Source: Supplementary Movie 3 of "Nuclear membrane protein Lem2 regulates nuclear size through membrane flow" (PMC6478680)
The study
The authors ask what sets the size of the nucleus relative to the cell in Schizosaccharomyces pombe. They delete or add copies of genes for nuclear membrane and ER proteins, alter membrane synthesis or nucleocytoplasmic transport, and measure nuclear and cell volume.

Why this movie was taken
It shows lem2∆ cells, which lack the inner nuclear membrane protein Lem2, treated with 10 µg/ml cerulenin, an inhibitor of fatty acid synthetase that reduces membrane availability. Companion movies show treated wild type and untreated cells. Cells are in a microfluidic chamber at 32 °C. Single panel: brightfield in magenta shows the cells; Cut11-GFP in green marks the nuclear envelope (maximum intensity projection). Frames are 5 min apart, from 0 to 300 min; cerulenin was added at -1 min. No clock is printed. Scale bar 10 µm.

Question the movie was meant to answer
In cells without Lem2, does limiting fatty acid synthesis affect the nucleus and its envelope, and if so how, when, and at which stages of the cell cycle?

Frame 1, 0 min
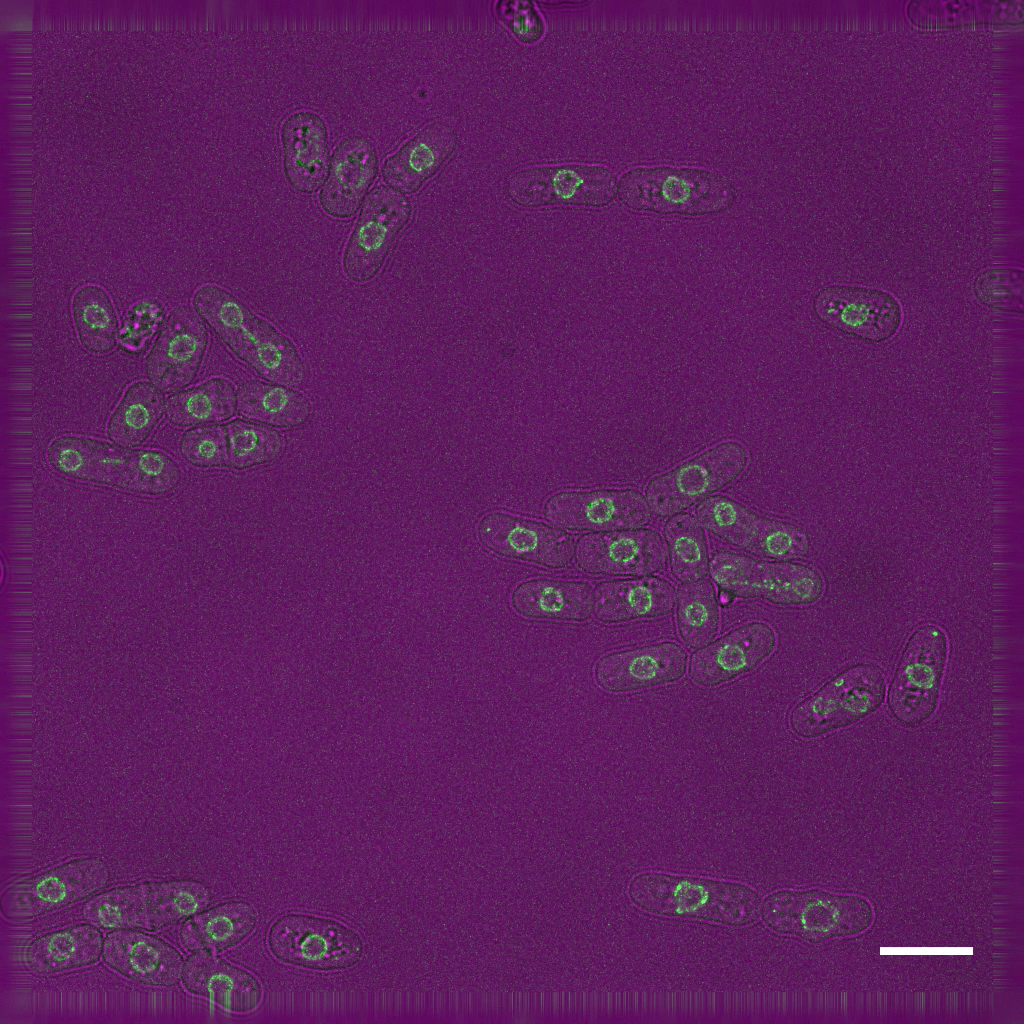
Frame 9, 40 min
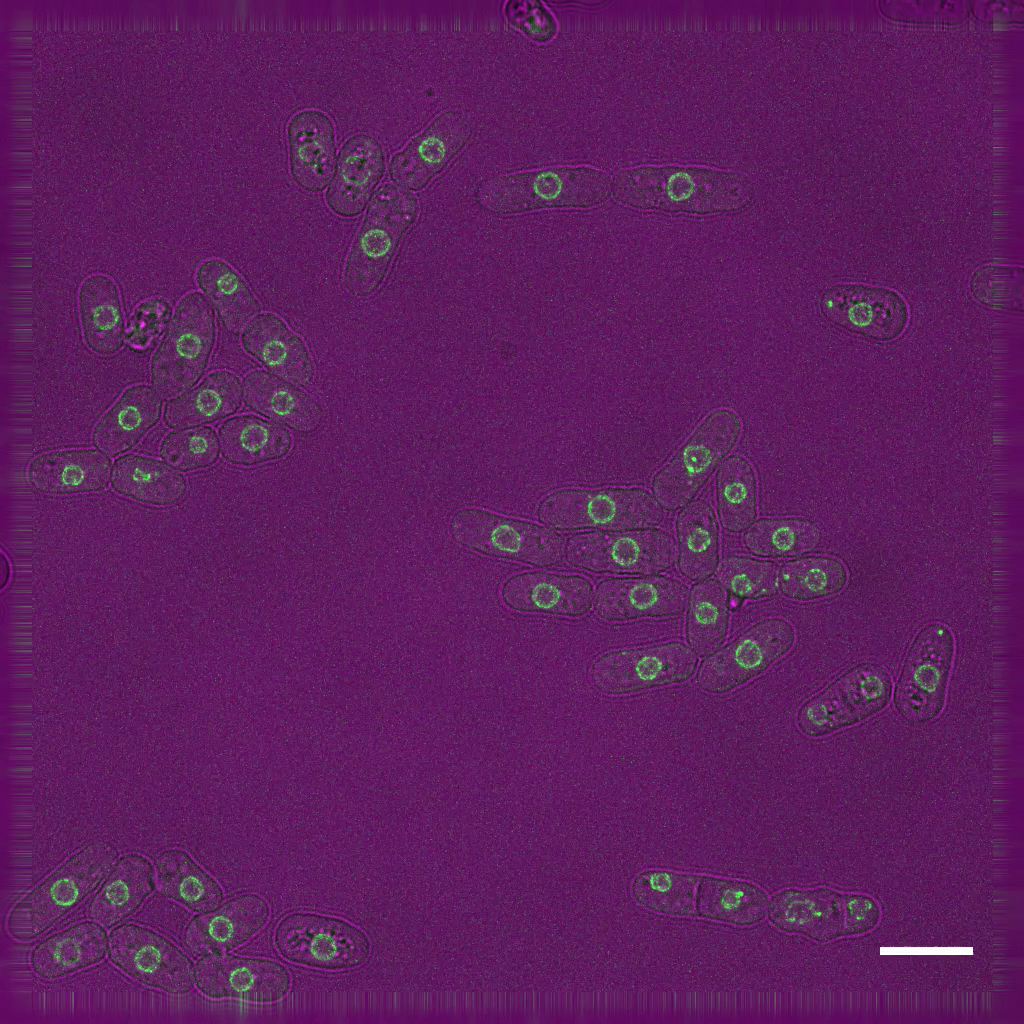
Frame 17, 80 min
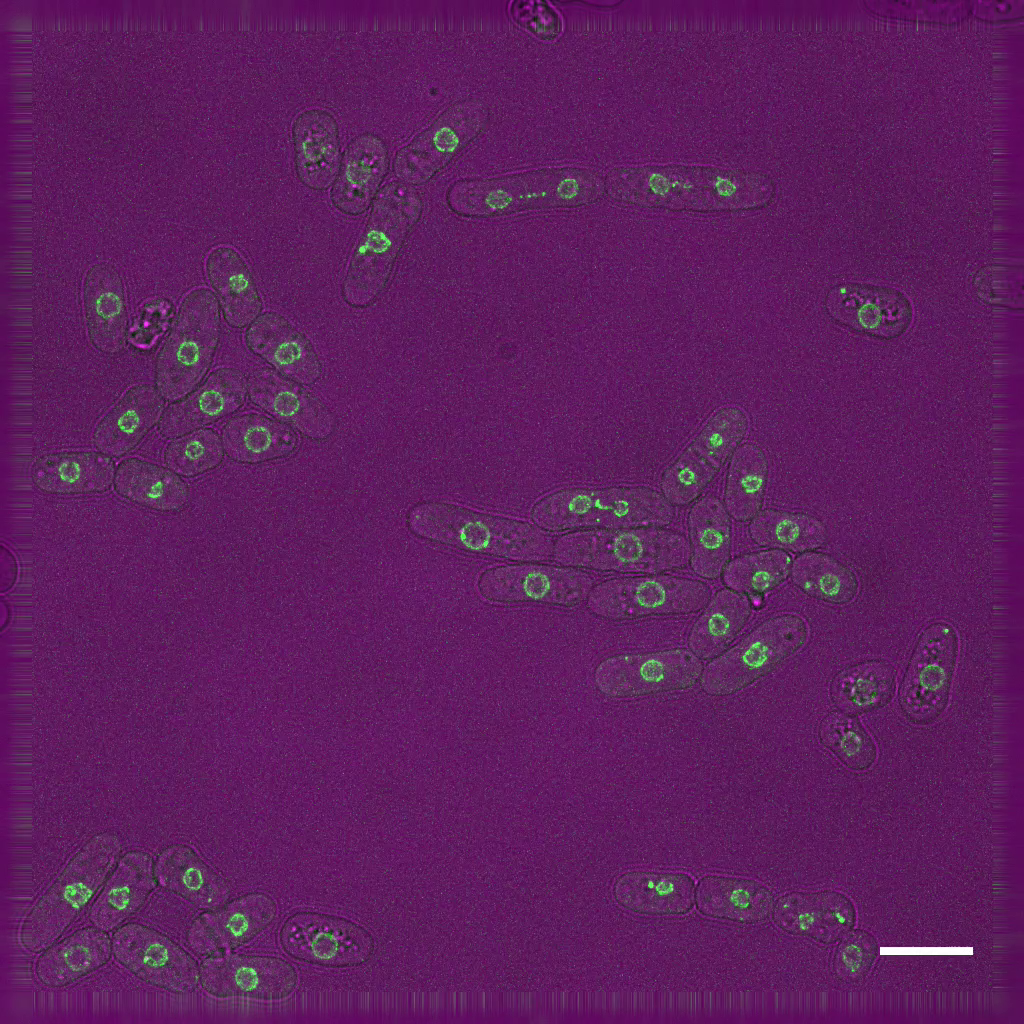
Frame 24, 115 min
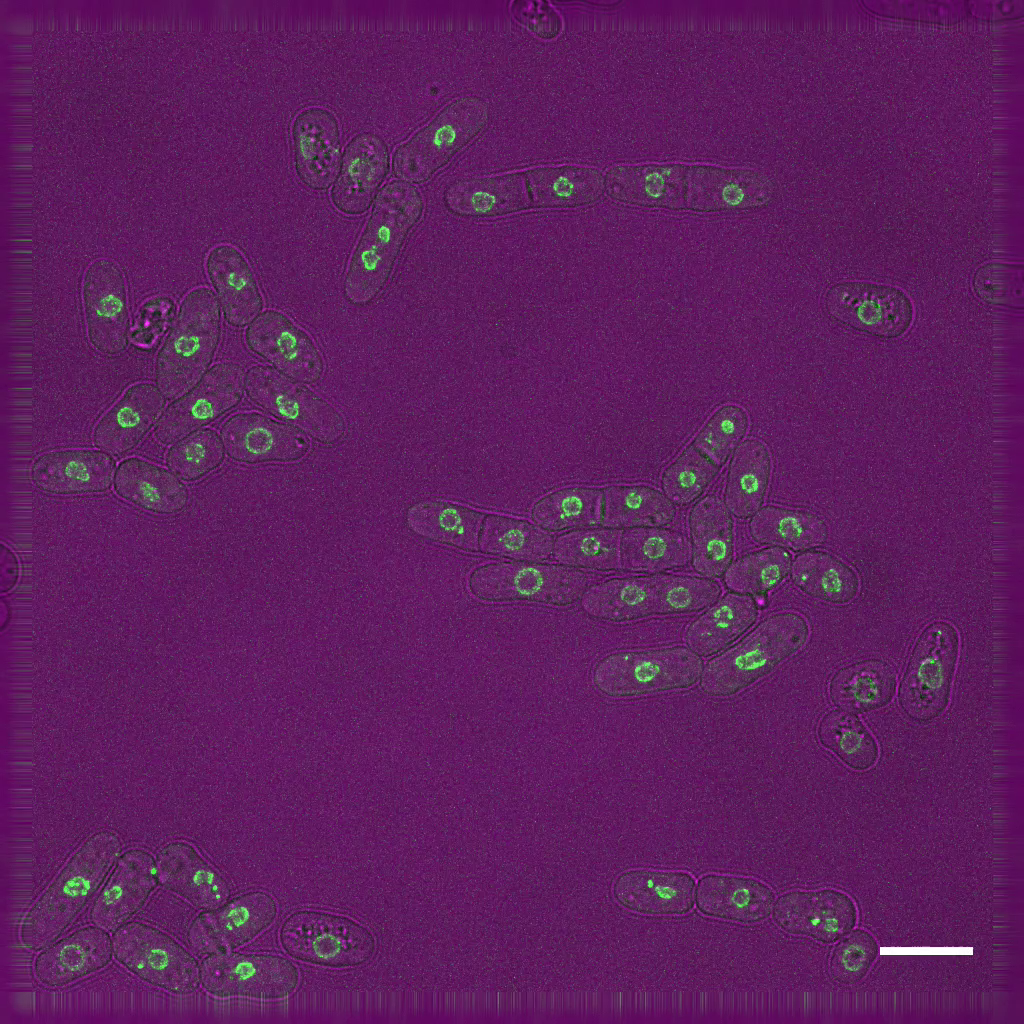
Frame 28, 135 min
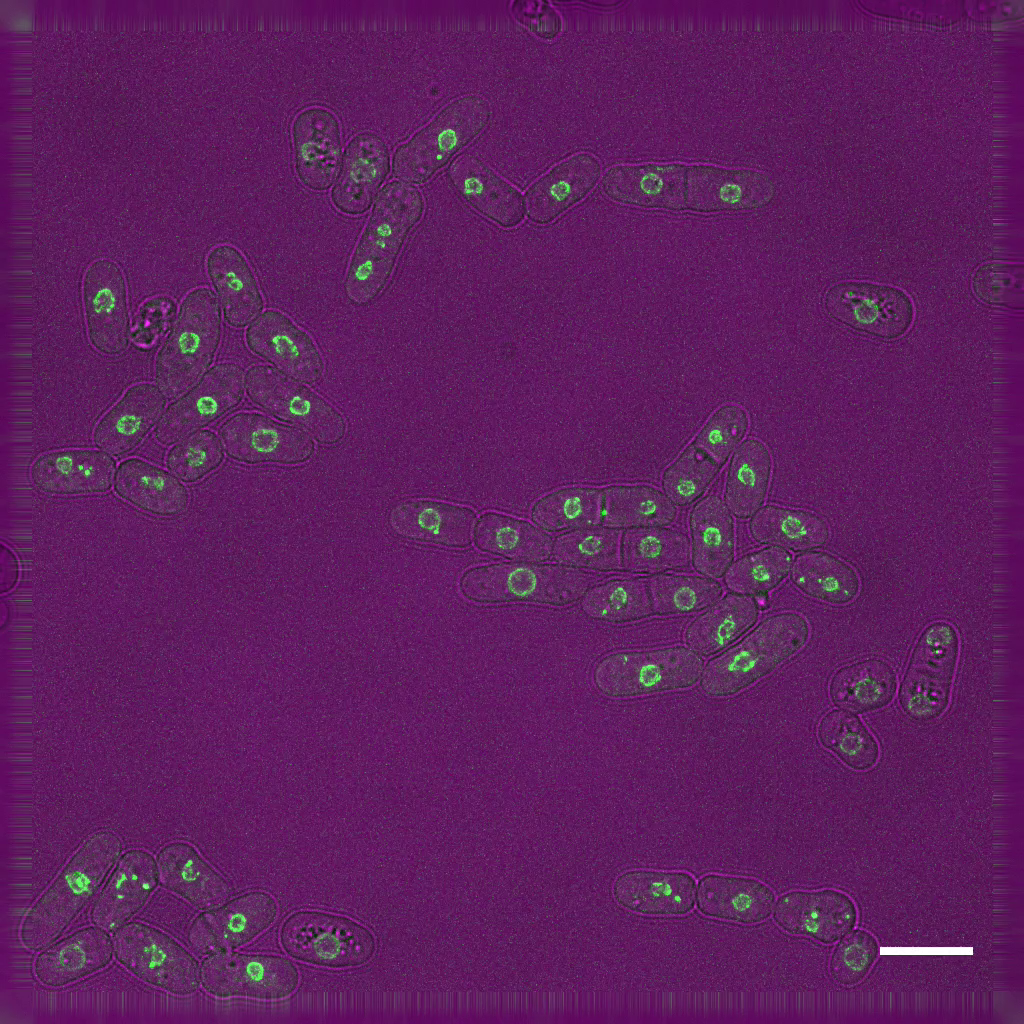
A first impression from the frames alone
Granular cells resist the drug: some complete mitosis and separate, and their nuclei stay closed and large. Seen: of two granular cells at right, one divides its nucleus early and is two separate cells by about 60–65 min; the other divides at about 120–125 min and its daughters are apart by about 170 min. Their Cut11 outlines are faint but mostly round to 300 min, as in non-dividing granular cells elsewhere, while smoother cells' nuclei shrink or crumple. This weakens my earlier explanation that low activity spares them, since these cells divide. Inference: the granules may be lipid droplets whose stored fatty acids replace blocked synthesis. Established: stored triacylglycerol can supply membrane lipid when synthesis is limited. Poor drug uptake or an altered physiological state are alternatives.

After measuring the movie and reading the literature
Some non-growing yeast cells keep large nuclei
When fatty acid synthesis is blocked in fission yeast lacking Lem2, most nuclei shrink or crumple over five hours, but four of six grainy cells in one field, which were mostly not elongating, keep round and large nuclei or give daughters that do.

Cause is untested here: no lipid stain, no measure of drug action, no imposed growth arrest, and no second treated lem2∆ field with brightfield. What follows is six granular cells in one field.

Fission yeast without Lem2 normally lose nuclear size when cerulenin blocks fatty acid synthesis. The first reader saw granular cells that seemed spared, two of which divide. That holds for most of them. Four of six end with clean, closed nuclei; the upper-left pair end faint, one irregular. At 300 min granular nuclei have a median diameter of 2.84 um (n=8) against 1.83 um for the rest (n=51), although the groups began alike. One divider was already in anaphase at the start. The other enters mitosis at about 120 min and its daughters part by 180 min.

The reader argued that fat stores protect these cells and that division excludes low activity. Length tests this. The five granular cells measured elongate by 0-3% in 75 min; eleven smooth cells by a median of 32%. The later divider therefore divided without growing first. The untreated lem2∆ movie has a similar granular pair: one hardly elongates, the other divides after 7% in the first 75 min. The state does not need the drug.

Growth and granules are nearly confounded. One smooth cell that does not elongate also keeps its nucleus. Granule contrast barely changes in the two cells followed, and granules appear in dying cells with collapsed nuclei.

Several measurements go against a growth rule. Of seven treated cells growing 5% or less, four end clean, two are faint and one crumples. Smooth cells continue to shrink after elongation slows. In the untreated movie, growth does not track granularity or Cut11 significantly, and the granular cells there do not lose Cut11. The later divider's daughters have about 1.5 times their mother's envelope area, so some membrane is available: stored lipid, transfer from the endoplasmic reticulum, or weak inhibition.

I commit to a pre-existing low-growth state as the main correlate (about 0.5), with reduced membrane demand as cause only at about 0.25. Lipid stores remain a live rival (about 0.25).

The paper's text and Fig. 2 report average shrinkage and do not mention spared cells; other figures and the supplementary images were not viewed. The nearest paper opened links lipid droplets with tolerance of lipid shortage. This is a small, unreported example of a familiar kind.

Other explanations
1. Granules are lipid droplets whose fat replaces blocked synthesis (first reader), about 0.25. For: granularity at 0 min separates groups without overlap (12.7-18.0 versus 5.5-11.9); G2's envelope gains area; stored neutral lipid is said to feed mitotic membrane; dark round bodies in the micrographs may be droplets (my inference). Against: granule contrast barely falls in the two cells followed to 300 min; F1 is spared with few granules; G5 (most granular, 18.0) and G6 end poorly; granules also appear in dying cells with shrunken nuclei. Contrast is a weak measure of droplet volume. Can act together with low growth.
2. Poor drug uptake or weak inhibition, about 0.2. For: G2 divides normally and its daughters' nuclei enlarge. Against: these cells do not grow, so escape from the drug is not enough. Not measured.
3. Dying or inert cells, about 0.05 overall; may fit G5 and G6. Against: G1 and G2 divide and separate.
4. Measurement artefact, about 0.05. Faint rings could be over-segmented, but outlines are visible by eye and two methods agree for G3, G4 and daughters; focus and bleaching are shared by neighbouring shrunken nuclei.

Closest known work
Nearest opened besides the source: PMC6037054 (passages). Same: links lipid stores with better outcome under lipid shortage; ammonium chloride suppresses cut mitoses and raises droplets in wild type. Differs: genetic mutants and a medium effect; the passages read do not treat interphase nuclear size or single-cell growth. Left as new: a few single cells spared in lem2∆ under cerulenin, and their lack of elongation.
PMC6478680 (source, opened): same movie; average shrinkage; no spared cells described.
Abstracts only: PMC9820488, division twice without growth on nitrogen starvation; differs, no lipid inhibitor. PMC4813296, a fatty acid synthase inhibitor blocks envelope expansion in mitosis; no spared cells in the abstract. PMC7264229, Lem2 and Lnp1 keep the envelope-ER boundary. PMC7619396, diacylglycerol feeds mitotic envelope growth.

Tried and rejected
Division as proof against low activity: rejected (G2 and undrugged U2 divide with 1% and 7% elongation in 75 min).
Granules alone as the protective factor: weakened by F1, G5 and G6.
Growth against granularity: treated cells rho -0.53, p=0.03, n=17; untreated rho -0.45, p=0.12, n=13; growth against Cut11 change, untreated, rho 0.25, p=0.42. The untreated tests do not support the reading. Granularity of undrugged U1 and U2 (11.9, 10.3) lies within the treated smooth range.
Automated cell masks merged clusters, so ends were hand-marked and refined; cells were hand-picked and not blinded. Untreated cell i (0.79) is probably a tracing error but stays in the untreated tests. Ring fits of G6 and U1 at 300 min failed and are not used. One early crop missed its cell and was replaced.

